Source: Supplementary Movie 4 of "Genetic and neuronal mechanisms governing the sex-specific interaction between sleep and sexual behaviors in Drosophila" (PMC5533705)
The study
The authors ask how sleep and sexual behaviour influence each other in adult flies, working with P1 neurons (male-specific courtship neurons) and DN1 neurons (sleep-related circadian clock neurons).

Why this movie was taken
It tests for functional communication from DN1 to P1 neurons. A brain explant from a male fly (R18H11-LexA/LexAop2-P2X2; R15A01-GAL4/UAS-GCamp6m) is imaged through a 40x water objective. P2X2, an ATP-gated depolarising channel, is expressed by the DN1 driver; the calcium sensor GCaMP6m (shown in grey, brighter when calcium rises) is expressed by the P1 driver. ATP is applied from 6 s of the movie's playing time; the methods say it was added by pipette to 10 mM final. Single panel, no printed labels, clock or scale bar. The methods give acquisition at 3 Hz; playback speed relative to real time is not stated. The related figure measures P1 neurites in the lateral protocerebrum, but which structures are visible here is not labelled.

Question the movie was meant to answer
Does the GCaMP6m signal in the P1-driver neurons change or stay the same after ATP is applied, and if it changes, where and when?

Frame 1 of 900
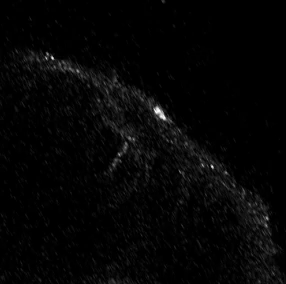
The explanted male brain lies quiet before stimulation. In fly brains, cell bodies sit in an outer rind and send neurites into a synaptic core. P1 neurons integrate courtship cues, with arbors in the lateral protocerebrum, while DN1 clock neurons lie in the dorsal brain and help time sleep. Here only DN1-driver cells should carry P2X2. ATP should open this cation channel and depolarise them; if they excite P1 neurons, directly or through intermediates, voltage-gated calcium entry should brighten GCaMP6m in the P1-driver cells. Inhibition could be hard to see from so dim a baseline. Flies have no known P2X genes of their own, but ATP and its breakdown product adenosine could still act by other routes, so specificity depends on controls without P2X2.

For now, GCaMP6m is dim, consistent with low resting calcium. One thin, beaded process runs inward from a faint, diffuse band beneath the brain surface; it is probably a P1-driver neurite, its beads perhaps varicosities or stretches passing through the focal plane. The compact bright patch at the surface could be a labelled cell body, but also autofluorescent tissue, so brightness alone does not show that it is active. The diffuse rim is probably largely background fluorescence. One frame cannot show whether calcium is steady.

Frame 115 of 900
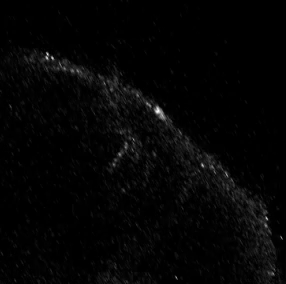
The P1-driver neurons show no calcium rise over this interval; their GCaMP6m signal slowly falls instead. The beaded neurite keeps its course and no wave of signal spreads along it. The band leading to it loses about 15%, the point where they meet about a fifth and the neurite itself about 10%, while the rim barely changes.

This looks like a stable low-calcium state, with too little voltage-gated calcium entry to raise the sensor, though brief transients could escape detection. A slow loss that favours the labelled neurites and the surface patch over the rim fits bleaching of the sensor, with slight drift or settling spontaneous activity as alternatives; it is not evidence of inhibition.

More of the arbor is labelled than one frame suggests. Averaged over the interval, the band forks into this inner beaded process and a fainter outer curve, which together outline an incomplete ring. In other work, neurons of this driver send arbors to the lateral protocerebral complex and through a prominent commissure (PMC4749567), so this is probably P1 arbor, although the same driver also labels other neurons.

Without a playback rate, the frame number alone cannot say whether ATP has arrived. If it has not, this is the baseline for any DN1-driven response.

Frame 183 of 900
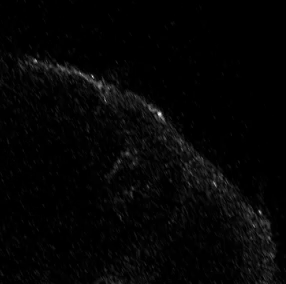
The P1-driver neurons stay at low calcium for nearly all of this interval: the beaded neurite keeps its place and faint GCaMP6m signal, with no rise building. Then, within a few frames at the end, the whole explant shifts. The brain outline, surface patch and neurite are all displaced, by unequal amounts, so the tissue has probably tilted or moved through the focal plane as well as sideways. Neurons do not relocate this fast; the likely cause is fluid pushed in as ATP is pipetted into the bath. If playback is 30 frames per second, 6 s falls here, which would make everything earlier the pre-ATP baseline.

No calcium response is clear yet. The neurite is no brighter. The second streak deeper in lies where the far side of the ring was already faintly labelled, so the tilt probably brings that stretch closer to focus rather than revealing new activity. The surface patch loses about a third of its signal as it moves, which is equally ambiguous. ATP must still reach P2X2 on DN1-driver cells, and any excitation must then pass to P1 neurons, so a delay would be unsurprising.

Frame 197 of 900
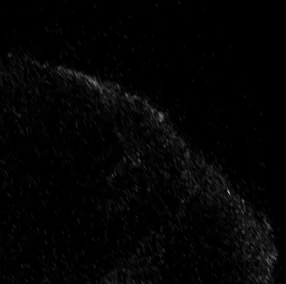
The P1-driver neurons still show no clear calcium rise. The beaded neurite stays faint while the explant keeps moving, then becomes harder to follow by the end. The second weak streak, roughly parallel to it, recurs in most of the interval before fading too; it probably belongs to the far side of the same ring, carried closer to focus by the tilt. A thin bright line also shows along the brain surface early on. It may be a labelled process, but it loses over a third of its signal by the end.

The late fading is poor evidence that DN1 cells inhibit P1 neurons. The surface patch loses about a third of its signal and the rim, which is probably mostly background, about a seventh at the same time, and the brain edge shifts again. Tissue moving out of focus explains this shared loss better than a fall in calcium, though a small fall could be hidden within it.

If ATP has just arrived, it may still be diffusing to P2X2 on DN1-driver cells, or their output may not yet have raised P1 calcium enough for GCaMP6m to report. Transmission is therefore neither shown nor excluded.

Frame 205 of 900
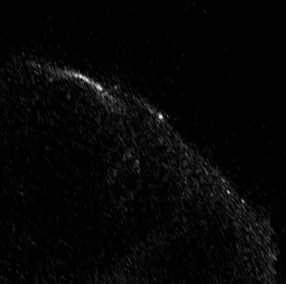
The P1-driver neurites probably begin to gain signal here, but the explant is again moving through focus, so no calcium response can be claimed. All labelled structures and the rim nearly vanish together, then return within a few frames. That shared collapse is loss of focus, not inhibition.

The return is uneven, and this matters more. The rim comes back only about a tenth above its level before the movement, whereas the arc along the brain surface reaches about a third above and the band beneath it about 1.8 times. A plain refocus would be expected to restore structures more equally, although a tilt can bring one plane forward and not another. The beaded neurite is visible only faintly and below its earlier level.

The arc curves inward toward the band, and in the companion registration of P1 and DN1 neurons a thick arch follows the dorsal margin before descending to a ring. The arc is therefore more likely part of the P1 arch than sheath. If each frame is one 3 Hz acquisition, the gain takes one to two seconds, which GCaMP6m could report. Signal that persists and grows once the tissue settles would favour activation by DN1 cells.

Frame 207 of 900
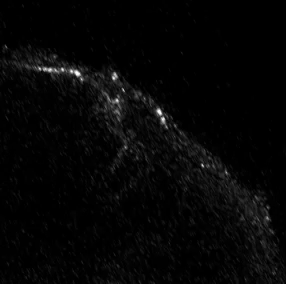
The P1-driver neurons now carry more GCaMP6m signal than before the movement. The explant swings back almost to its starting position within about two frames. In that pose the arch along the surface is about 1.8 times, the band beneath it about 2.4 times and the bend where a thin process turns deeper about 1.3 times its level just before the movement. The surface patch only regains its earlier brightness and the rim stays about 15% above its own, so the gain is selective for the neurites.

This is what excitation from DN1 cells could produce, direct or through intermediates, as calcium enters depolarised P1 neurites. It is not yet proof. The step coincides with the jump, the surface contour flattens, and a second surface patch appears in the same instant at twice its earlier level, so part of the gain is probably tissue newly in focus.

The arch is now thin and beaded and lies just inside a fainter outer layer, so it is more likely a labelled process than a sheath fold. The band, bend and process match the baseline arbor in place. A gain that continues once the tissue is still would separate calcium from movement.

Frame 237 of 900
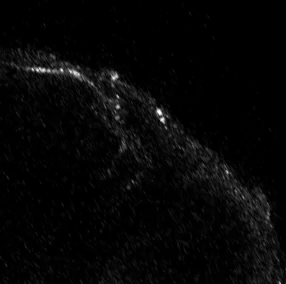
The P1-driver neurons hold a raised GCaMP6m signal after the explant has largely stopped moving, which makes this a fairer test than the preceding frames. The arch keeps climbing to about twice its level before the movement, reaching its highest point about 16 s after the first movement if each frame is one 3 Hz acquisition. Sustained calcium entry into the arch, driven by DN1 cells, would explain a gain that outlasts the jump.

The rest of the arbor does not follow together. The band where the arch turns inward falls back a little but stays almost twice its former level, and a row of beads within it becomes distinct and persists. The bend stays about a third above. The inner process beyond it is weaker than before the movement, and the outer curve is no brighter. Such unequal levels could mean that calcium rises first in the arch, or that the new plane favours it.

The arch runs inward without a break to join the band leading to the bend, so it is a labelled neurite bundle continuous with this arbor. The rim gains far less than the arch, which argues against a general brightening of the field.

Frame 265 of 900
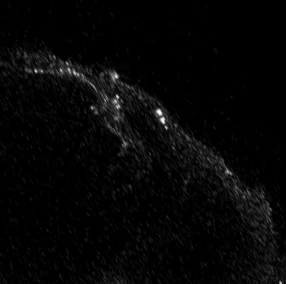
The calcium signal in the P1-driver neurons shifts along the arbor while the explant stays nearly still. Where the arch turns inward, the beads merge into a brighter cluster, whose signal rises by more than a third to over 2.5 times its level before the movement. A spot on the inner side of the band grows steadily into a pair. The bend begins to brighten too. Calcium entering at varicosities would produce this, and the timing fits delayed excitation from DN1 cells.

The arch loses about half its gain over the same interval, first along the stretch farthest from the bend, as its inward continuation sharpens into fine, roughly parallel strands. The cluster could therefore be receiving excitation as the arch recovers, or focus could be sliding from one to the other.

Several features favour calcium. The beads keep their positions as they brighten, the arch fades without widening, and the tissue rim beside both holds within a few percent. The drift reading is not excluded, because the arbor is oblique and a small change of depth could trade one stretch for another. If each frame is one 3 Hz acquisition, nearly half a minute has passed since the first movement.

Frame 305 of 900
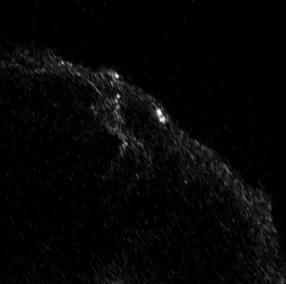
The calcium signal in the P1-driver neurons keeps moving through the arbor: it crests in the bead cluster and then builds in the branches deeper in. The cluster reaches nearly three times its level before the movement early in the interval, about half a minute after the first movement if each frame is one 3 Hz acquisition. It then falls by about a fifth, and the pair on its inner side dims modestly. Meanwhile the bend rises steadily to about twice its earlier level and reads clearly as a branch point, with a short process turning inward and a fainter outer one continuing deeper. The outer curve, which had sagged below its earlier level, recovers and passes it.

A wave of this kind could reflect excitation from DN1 cells reaching successive parts of the arbor, calcium clearing from one stretch as it enters the next, or ATP soaking inward to P2X2 on different DN1 fibres. It crosses the arbor over tens of seconds, far too slowly to be conducted spikes.

The arch shrinks to a thin strand. Slow drift into a deeper plane would produce the same order of events, but the rim beside the arbor changes little while the neurites change by a third or more, so drift alone is the weaker explanation.

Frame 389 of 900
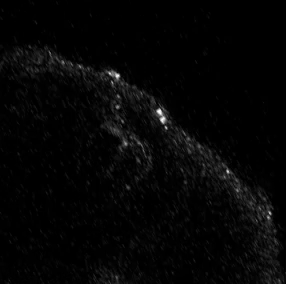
The outer branch of the P1-driver arbor reaches its highest signal of the response here, while the parts that brightened first recover. The outer process beyond the branch point now forms a continuous curve that bends deeper, the same curve faintly labelled at baseline. Along its course the signal peaks at about 1.8 times its level before the movement, about 50 to 60 s after the first movement if each frame is one 3 Hz acquisition. The branch point holds near twice its earlier level and declines only slightly.

The arch has returned to its level before the movement, and the bead cluster falls by almost half toward its own. A rise followed by recovery in the arch and cluster, with a later and slower rise and fall deeper in, is the shape of a transient calcium response. It fits excitation from DN1 cells that ends through receptor desensitisation, synaptic adaptation or calcium clearance, none of which the movie can tell apart.

The curve and branch point together outline a ring, like the P1 arbor in the companion registration. Drift toward a deeper plane could still exaggerate the sequence, since the arch fades as its strand thins, but the steady rim beside it argues that most of the change belongs to the neurites.

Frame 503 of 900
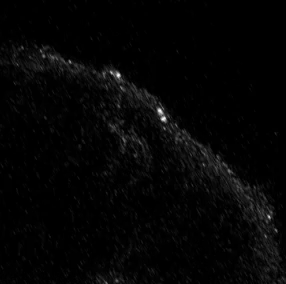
The P1-driver neurons are recovering from the earlier rise, and the recovery now reaches the deeper branches. The beads below the second surface patch fade progressively, and the cluster they belong to drops below its level before the movement. The outer curve does the same a little later, although its course stays traceable. The branch point dims throughout and ends only about a fifth above its earlier level. No part gains signal that then spreads.

Falling P1 calcium explains this simply, as the excitation presumed to come from DN1 cells fades and the neurites clear calcium. Active inhibition is possible but not needed. Bleaching, already suggested by the slow decline at baseline, is probably carrying some signals below their starting values, so undershoot should not be read as hyperpolarisation.

The second surface patch stays nearly constant and the pair loses about a tenth, far less than the neurites. That argues against a uniform loss of focus, although the patches are larger and may not be labelled neurons. If each frame is one 3 Hz acquisition, nearly two minutes have passed since the first movement, so this recovery is slow compared with the decay of GCaMP6m itself and probably follows lingering activity, slow calcium clearance or drift.

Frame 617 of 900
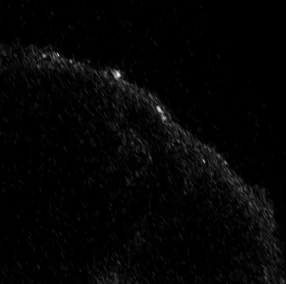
The P1-driver neurons return to low calcium, and their neurites sink toward the noise without a second rise. The branch point, last to recover, passes its level before the movement early in the interval and ends somewhat below it; the outer curve ends about a quarter below. The decline is smooth. In single frames the strands seem to weaken, recover and blur, but averaged over the interval the branch point and curve remain clearly traceable, so the arbor has dimmed rather than left the plane.

Isolated specks nearer the surface do not spread along any neurite and do not look like conducted activity.

The second surface patch rounds into a single spot with little change in brightness, and the neighbouring pair narrows and dims at the end. These shape changes show that the tissue is still creeping, so drift contributes. Bleaching probably does as well, because the signal was already falling before ATP. Inhibition by DN1 cells is not required.

If each frame is one 3 Hz acquisition, nearly two and a half minutes have passed since the first movement, and the neurites have been back near or below their starting signal for the latter part of this interval. Any DN1-driven excitation here was therefore transient.

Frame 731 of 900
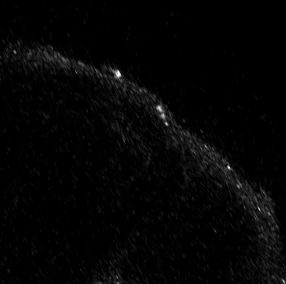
The P1-driver neurons show no further calcium rise. Their deeper arbor is dim in single frames, where a strand or haze seems to come and go, but averaged over the interval the branch point and outer curve keep their shape and continue to lose signal slowly. The branch point ends about 30% below its level before the movement. The neurites are therefore still in place at low calcium, and the apparent flickering is noise rather than activity.

Gains are confined to the brain surface. The second surface patch becomes somewhat brighter and more compact, and the neighbouring pair becomes a row of three beads. Calcium entering a superficial labelled process could light beads in this way, but excitation from DN1 cells should also reach the deeper neurites, which it does not at this stage. Slow creep of the tissue through the focal plane explains the row better, and the brain outline does move gradually over this period.

If each frame is one 3 Hz acquisition, about three minutes have passed since the first movement. The earlier rise has not returned, so ATP still present in the bath, if it is, no longer produces a detectable excitation of these neurites.

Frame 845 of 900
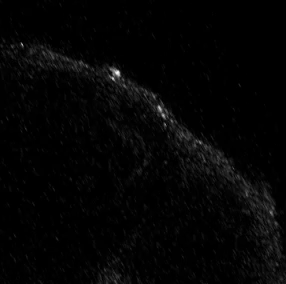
The P1-driver neurons remain at low calcium, and the small gains at the surface do not grow. The third bead in the row fades early and returns only weakly. The second surface patch dims slightly and spreads into a small cluster only at the end, too late to tell a response from a focus change.

Deeper in, the curve and branch point persist in the average of the interval, near the noise limit in single frames, and lose a little more signal. They do not rise with any later excitation.

If each frame is one 3 Hz acquisition, more than three and a half minutes have passed since the first movement. This long quiet tail means that the earlier rise was not followed by persistent activity in these neurites. GCaMP6m in P1 neurons does not report DN1 activity, so whether DN1 cells are still depolarised, desensitised or silenced by prolonged P2X2 opening cannot be seen. In other work, DN1 neurons inhibit other clock neurons (PMC5666710) and some are glutamatergic (PMC9407311); similar late inhibition of P1 neurons could be hidden in a signal this low.

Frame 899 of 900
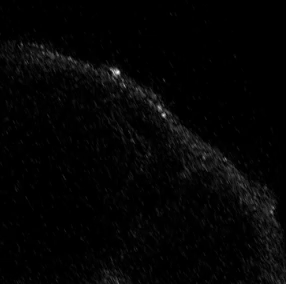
The P1-driver neurons end the movie at low calcium, well below both the earlier peak and the baseline. Two fine strands, roughly parallel, emerge from the haze beneath the second surface patch late in the interval, along the course of the earlier arbor. They sit barely above noise and do not spread. Averaged over the interval, the branch point has little more than half the signal it had just before the movement, and the outer curve is still in place.

The second surface patch draws back in, and the neighbouring pair dims further, so neither shows growing excitation. The rim has also lost nearly a fifth of its signal. Bleaching and slow drift explain such a shared decline better than inhibition, although they leave room for some fall in resting calcium.

If each frame is one 3 Hz acquisition, nearly four minutes have passed since the first movement. The P1 neurites rose and recovered once and then stayed quiet, which fits transient excitation following activation of DN1 cells. ATP without P2X2 in the same preparation would test whether DN1 cells are needed, and directly exciting P1 neurons now would test whether the sensor could still respond.

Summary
ATP should open P2X2 on DN1-driver cells and depolarise them; if they excite P1 neurons, calcium entry should brighten GCaMP6m. If playback is 30 frames per second, ATP arrives near frame 180, just as the explant starts to shift. Until then the P1-driver neurons are quiet and slowly lose signal, probably by bleaching; averaging shows a faint band that forks into a partial ring. From about frame 180 to 207 the explant moves, probably as fluid enters. It then returns almost to its starting position with brighter neurites. The gain peaks in sequence: the arch along the surface near frame 229 (about 2.1 times its level just before the movement), the bead cluster where it turns inward near 271 (about 2.9 times), the branch point near 309 (about 2 times), and the outer curve around 335–370 (about 1.8 times along its course). Each then recovers, the arch by about 370 and the branch point by about 530. The arbor stays in place but keeps dimming to the end. If frames are 3 Hz acquisitions, the peaks fall about 16, 30, 43 and 50–65 s after the first movement.

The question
Yes, it changes: GCaMP6m signal rises after the presumed ATP time and then falls back. It starts in the arch and bead cluster during frames 203–207, spreads in order to the branch point and outer curve, and is over by about frame 530. Part of the first step comes with the jump and could be a new focal plane. The later changes happen in nearly still tissue, with the beads in fixed positions, and the rim beside the arbor changes little while the cluster gains more than a third and the arch loses half its signal. A transient calcium rise is therefore the better reading, and it fits excitation from DN1 to P1 neurons, direct or indirect. Not every part takes part: the inner process beyond the branch point does not rise above its earlier level. In the companion movie without P2X2, signal drifts slowly upward with no comparable rise and fall, but that movie images DN1 rather than P1 neurons. This one recording cannot exclude slow drift through an oblique arbor or prove that DN1 cells are the cause; a P1 recording with ATP but no P2X2 is needed.

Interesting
First, the peaks travel from the arch to the outer curve over roughly 35–50 s if frames are 3 Hz acquisitions, far too slowly for spikes. ATP may soak inward to successive DN1 fibres, inputs may act through slow transmitters, or focus may slide along the arbor. Confidence is moderate that the order is real, low on its cause. Volumetric imaging with a calcium-insensitive marker, and light-gated DN1 activation instead of ATP, would separate these.

Second, a second surface patch is weak at baseline, brightens about twofold in one step at frame 207 and never recovers, unlike the neurites. That makes tissue newly in focus more likely than a responding cell body. Confidence is moderate. The calcium-insensitive marker would tell.

Third, the branch point ends with little more than half its signal just before the movement. It was already falling by over a quarter before ATP, so bleaching probably explains much of this; drift, inhibition, or extracellular calcium bound by 10 mM ATP could add to it. Confidence in inhibition is very low. Vehicle and calcium-compensated ATP controls and voltage recording from P1 neurons would separate these.

